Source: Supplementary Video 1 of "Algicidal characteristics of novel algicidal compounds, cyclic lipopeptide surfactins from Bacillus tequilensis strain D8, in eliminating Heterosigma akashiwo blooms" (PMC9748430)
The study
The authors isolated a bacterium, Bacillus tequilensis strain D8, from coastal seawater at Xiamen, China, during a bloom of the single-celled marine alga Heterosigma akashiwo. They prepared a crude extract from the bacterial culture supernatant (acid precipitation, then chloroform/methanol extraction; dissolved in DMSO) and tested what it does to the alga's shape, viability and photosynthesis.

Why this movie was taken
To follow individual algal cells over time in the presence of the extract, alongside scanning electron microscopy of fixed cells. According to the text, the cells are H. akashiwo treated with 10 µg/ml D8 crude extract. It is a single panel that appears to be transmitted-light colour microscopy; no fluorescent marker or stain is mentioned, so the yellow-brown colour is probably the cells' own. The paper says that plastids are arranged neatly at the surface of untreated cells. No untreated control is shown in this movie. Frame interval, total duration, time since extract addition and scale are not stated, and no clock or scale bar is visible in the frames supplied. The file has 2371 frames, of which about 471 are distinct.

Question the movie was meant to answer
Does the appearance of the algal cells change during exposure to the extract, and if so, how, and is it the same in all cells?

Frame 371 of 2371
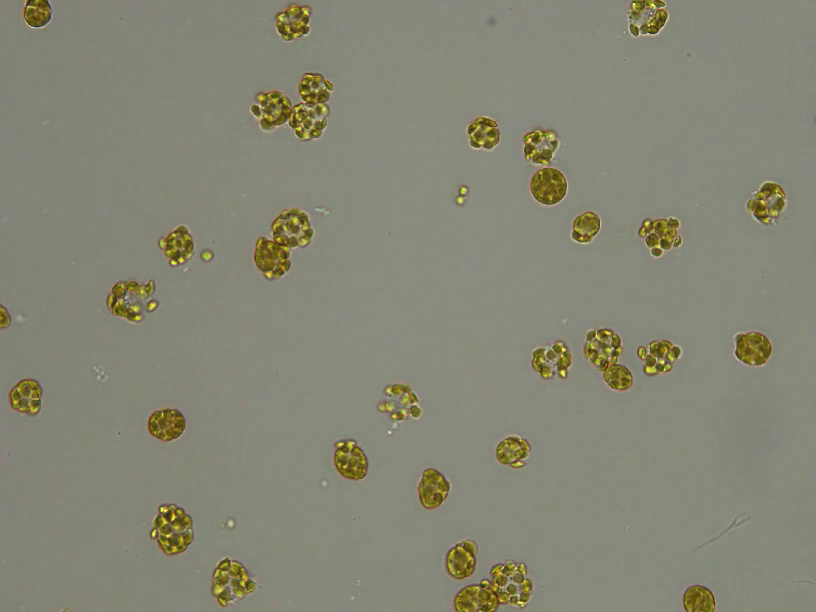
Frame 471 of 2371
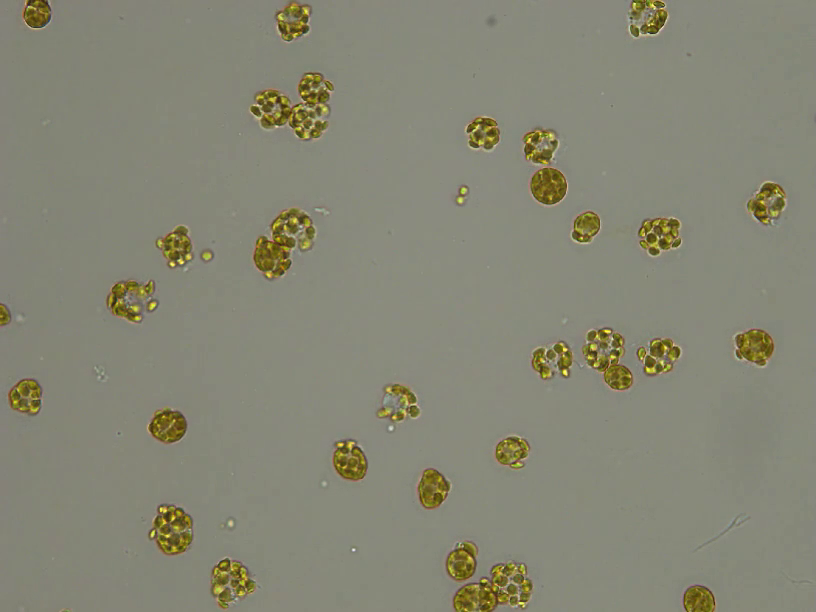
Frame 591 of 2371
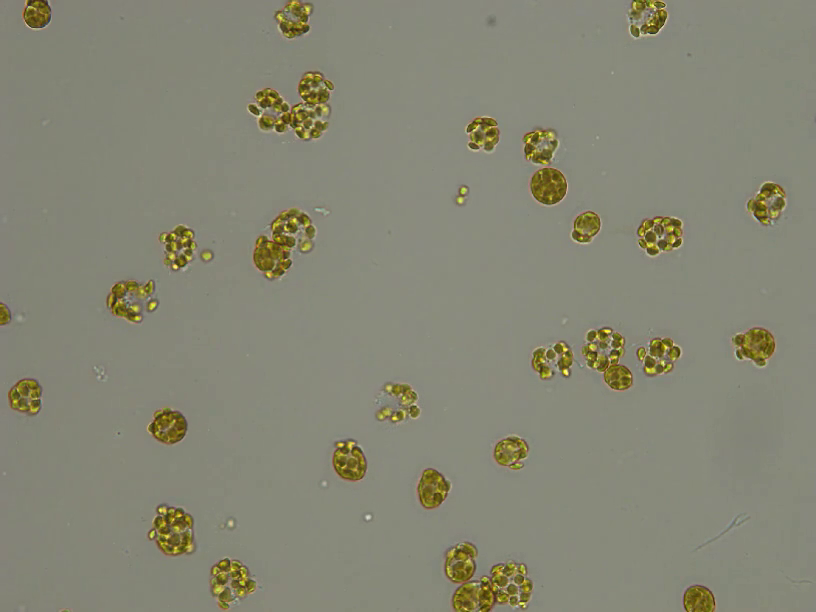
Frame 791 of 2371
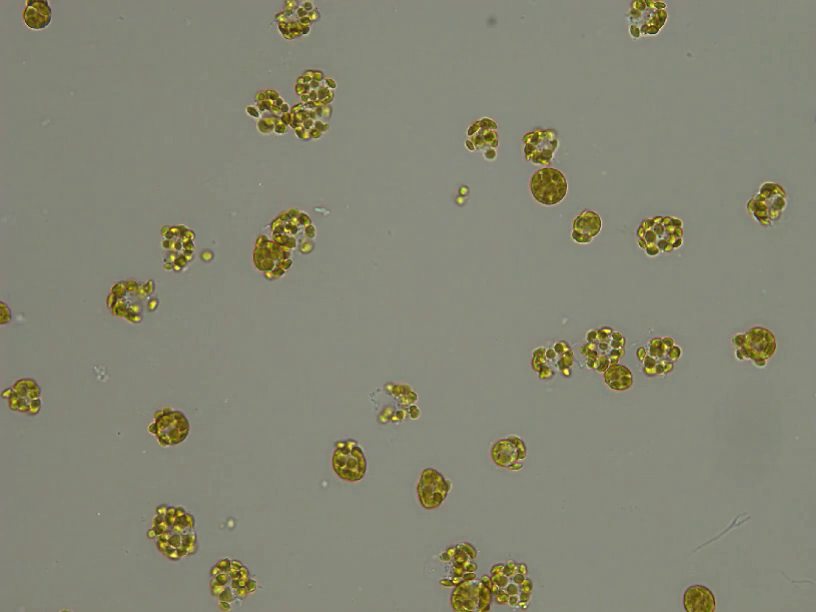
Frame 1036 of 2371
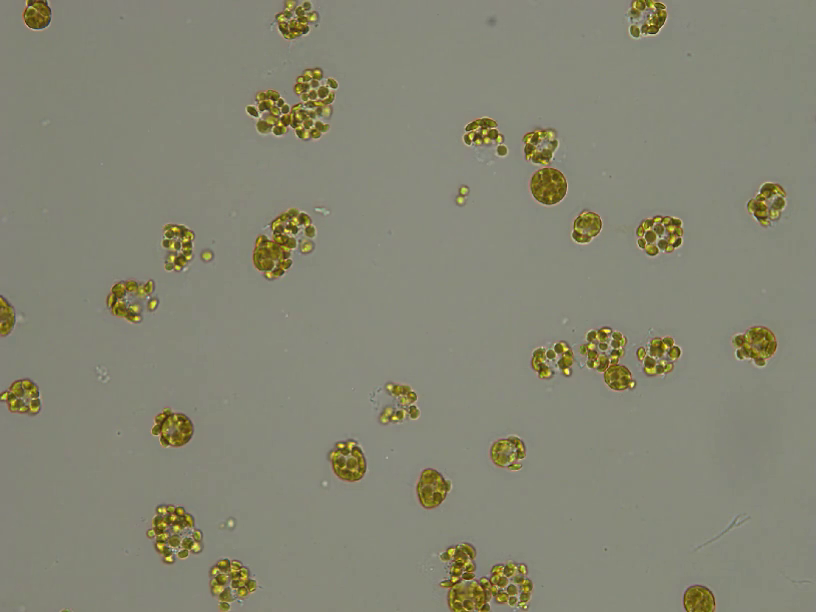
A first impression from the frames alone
The cell rounds up and shows a clear slit, then a clear centre, hundreds of frames before it opens. Seen: the cell is a smooth oval through about frame 406. By 471-541 it is rounder and a narrow pale streak crosses its interior, still visible at about 676. By 879-947 the middle is paler, while the outline remains a smooth sphere with plastids pressed against one side. The ring form appears only between 1082 and 1149. Inference: shape loss and internal clearing come before surface failure, so the first visible lesion may be inside the cell or in osmotic and cytoskeletal control, with the surface failing late. A swelling vacuole or perinuclear space pushing plastids outward could produce slit, sphere and ring in that order. The notes treat the opening mainly as a surface event.

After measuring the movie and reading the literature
Algal cell loses plastids before it suddenly opens
In one alga treated with a bacterial extract, plastids appear outside one side of the cell no later than the first pale streak inside it, and the rest stays round for hundreds of frames before opening suddenly; only 2 of 19 tracked cells or fragments clearly show that whole sequence.

What cannot be tested comes first: there is no membrane dye, vacuole or nuclear dye, focus stack, untreated movie or time base. Mechanism is therefore open.

The finding says this cell rounds and clears inside while its surface stays a smooth sphere, and opens only later. Rounding, streak, slow paling and late opening are real. The smooth sphere is not. By eye a plastid lies outside the body line at the top by about 341-373 and another at upper left by 417-421; the streak is clear at 421-433. By 881-1085 a crescent of four or five plastids sits outside a sharply bounded round body. The proposed inside-first order is thus not supported in the cell it was drawn from.

Some measurements go against a simple surface-first account too. The top edge does not move outward, and solidity departs from baseline only at 669. The fitted body radius rises to 18.9 px at 593 before falling to 17.9 at 1081, so early swelling is possible; swelling just before opening is not seen. Cell 16's body grows from 17.4 to 19.2 px. Across cells, outline roughening precedes clearing in only 10 of 15, and in 7 of 13 at a stricter threshold. Area gain precedes clearing in 15 of 16, but cannot tell plastid exit from swelling.

At 1101 the named cell changes abruptly: area growth goes from 0.31 to 4.3 px per frame and the centre nearly reaches background. Drift and splicing do not explain it. The full sequence, plastids out on one side, round remainder, later failure, is clear in 2 of 19 tracked cells or fragments (21 and 22), and cell 22 fails without the large area jump. Cells 10 and 16 show the first part only. Cell 1, partly out of view, looks smooth until it opens; cell 20 begins pale inside a smooth outline; cell 28 does not change.

My reading for cells 21 and 22 is local plastid loss, rounding of the remainder, then a separate failure. Whether plastids are naked or in blebs, and whether the remainder is sealed, is untested. The paper's FDA signal falls to about 20% of cells by 5 min at this dose, while cells look compact, so round need not mean alive.

The paper reports rupture, plastid spill, swelling and collapse, calling release immediate; its SEM shows no intermediate. A peptide study filmed rounding, local swelling and one-sided chloroplast release in Chattonella. What remains is a small new case: a delay between first plastid loss and opening, in 2 of 19.

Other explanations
(1) Internal space swells first and the surface fails last (the first reader's mechanism), about 15% for this cell. For: gradual paling before 1101; radius rise to 593; solidity onset late; cell 20 pale inside a smooth outline; cell 1 smooth until it opens. Against: external plastids visible no later than the streak; body radius not rising in the 500 frames before opening; pale pixels below 20 until then. No vacuole or nucleus is identifiable.
(2) General osmotic swelling after permeabilisation, about 55% as a contributor. For: area gain in 18 of 19 tracked objects; cell 16's fitted body radius grows 17.4 -> 19.2 px over the movie; the authors report swelling. Against: cell 21 body radius falls 593-1097; cell 22 shows no clear trend (14.0-16.2 px).
(3) The streak is only a gap between surface plastids, about 65%. For: similar lines present at the top of this cell from frame 161. Untested: needs a focus stack.
(4) Focus, rotation or splice, about 5%. Against: checks.
(5) Handling or light on the slide rather than extract: cannot be excluded; no control movie. Fixed-time control images show compact cells.

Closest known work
Nearest: PMC3202551 (opened). A membrane-active peptide on Chattonella: motility stops, cell rounds, a small local swelling expands and bursts, chloroplasts leave through one part of the membrane; Heterosigma also swells and lyses within 2 min. Same: rounding, local surface change, one-sided plastid release. Differs: agent; the detailed time-lapse is Chattonella, about a minute, with chloroplast lysis; the passages read describe no round remainder that fails later. PMC9748430 (opened, source): same movie, release described as immediate. Left as new: in 2 of 19 tracked cells/fragments here, a round remainder persists for hundreds of frames between first plastid loss and opening. Searches found nothing closer; only openly licensed titles and abstracts were searched. Wang et al. 2005, cited by the source for rhamnolipid lysis, was not opened.

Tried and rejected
Per-angle radius from a fixed centre mixes displacement and bulging; used only for early edge shifts. Top-edge profile: no outward motion, so the top cap may reflect the body drawing back. Solidity: onset 669 in the named cell, and order across cells changes with threshold, so it does not establish roughening-first. Pale-pixel 5-SD onset (241) comes from a near-zero baseline; discarded. Sudden-step test: cell 21 is the strongest (area step 0.37, pale step 0.19, both at 1153); cell 1 0.43 at 1337; cell 20 0.30 at 105; other cells 0.19 or less, so a sudden expansion is not general. My first draft's claims that the body does not swell and that a delayed second failure is a wider pattern were narrowed. Clusters 4, 6, 9, 17, 26, edge fragment 15 and debris 8, 13 were left out of the 19.

